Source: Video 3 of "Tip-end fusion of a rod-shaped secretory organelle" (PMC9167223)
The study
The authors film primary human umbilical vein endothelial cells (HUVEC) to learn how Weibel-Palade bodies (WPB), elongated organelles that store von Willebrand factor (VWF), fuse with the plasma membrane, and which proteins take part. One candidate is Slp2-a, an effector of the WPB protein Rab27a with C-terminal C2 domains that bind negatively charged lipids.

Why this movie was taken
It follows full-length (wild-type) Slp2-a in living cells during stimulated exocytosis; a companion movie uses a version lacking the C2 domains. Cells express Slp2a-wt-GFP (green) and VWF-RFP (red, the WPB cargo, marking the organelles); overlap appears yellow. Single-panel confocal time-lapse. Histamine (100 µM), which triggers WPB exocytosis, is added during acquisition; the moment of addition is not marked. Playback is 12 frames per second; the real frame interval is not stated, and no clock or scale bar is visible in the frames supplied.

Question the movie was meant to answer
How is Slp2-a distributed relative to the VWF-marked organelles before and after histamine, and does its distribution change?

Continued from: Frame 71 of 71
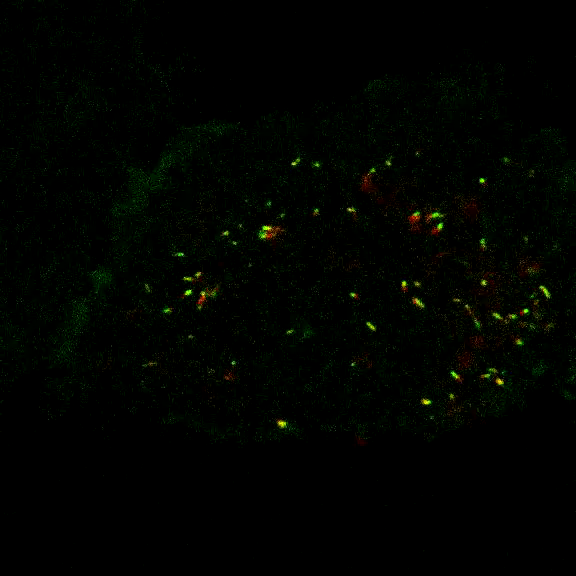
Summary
HUVEC store VWF as tubules packed into rod-shaped Weibel-Palade bodies. In other work, Rab27a recruits Slp2-a to them, and histamine raises calcium to trigger fusion. Times are frame numbers because neither the interval nor the moment of histamine addition is known; several consecutive frames repeat one image, so timing is coarse.

At frame 1, Slp2-a coats most of the dozens of rods, which mainly jiggle and pivot. Around frames 7–9 and 19–27, deeper sections expose nuclear Slp2-a haze and the perinuclear VWF network, and rods returning by frame 11 show that many losses there were optical. Between frames 13 and 14, about six organelles round up or turn into VWF clouds at once beside sharp neighbours, and two more follow by frame 16. This is probably the histamine response. One of them, a sphere above the nucleus with a Slp2-a rim, loses the rim between frames 20 and 21, and a ragged VWF patch remains to frame 71. Meanwhile a small organelle makes a long directed run above the nucleus (frames 18–26).

A deep-to-basal jump comes at frame 28. After it the cell shows mostly local rearrangement and no convincing new fusion. About 70–75 organelles are resolved, against about 95 at frame 13, and they look shorter: fusion, depth and bleaching could all contribute.

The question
The movie answers partly. Before the burst, Slp2-a lies along most VWF organelles, with a weak pool in the cytosol or at membrane (frames 1, 11). During the burst it stays on some rounding organelles as a rim or spot (frames 14, 16) and is then lost before the VWF, most clearly at the sphere (frames 20–23). Afterwards it still marks most visible organelles (frames 52, 71), so there is no wholesale dissociation.

Its distribution does shift at the cell border. The left border band broadens late and is nearly twice as bright at frames 54–55 as at frame 1, while the rods and the neighbouring cell are no brighter. This fits a growing plasma-membrane pool, but depth, flattening or overlapping borders could add to it, and transfer from fused organelles is not shown. The burst gives a working before and after, though the addition itself is unmarked.

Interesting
1. VWF patches lacking Slp2-a stay for the rest of the movie above the nucleus and beside the upper cluster, where rods turned into clouds in frames 14–21. They are probably released VWF stuck to the cell. Confidence is moderate; perinuclear cargo remains an alternative for other inner patches. Test with anti-VWF antibody in the medium during live imaging.

2. Organelles differ in Slp2-a relative to VWF: a pair above the nucleus is nearly all Slp2-a (frames 1, 11), while several nearby are VWF-rich. This could reflect maturation or Rab27a content. The difference is fairly certain, its cause is not. Test with Rab27a co-imaging and pulse-labelled VWF.

3. Slp2-a often sits toward one end of an organelle late on: about a third of rods in frames 50–71, against about a seventh in the early basal sections. The ends point in varied directions and the channels show no overall offset, so simple misregistration does not explain it; in a companion movie of one organelle, Slp2-a keeps to one end as the rod turns. It may mark a membrane-facing tip. Confidence is low to moderate, because tilt, motion between channels or VWF haze beside a rod could mimic it, and the movie of the C2-deleted form shows a similar rise by the same measure. Test with simultaneous two-channel TIRF and registration beads.

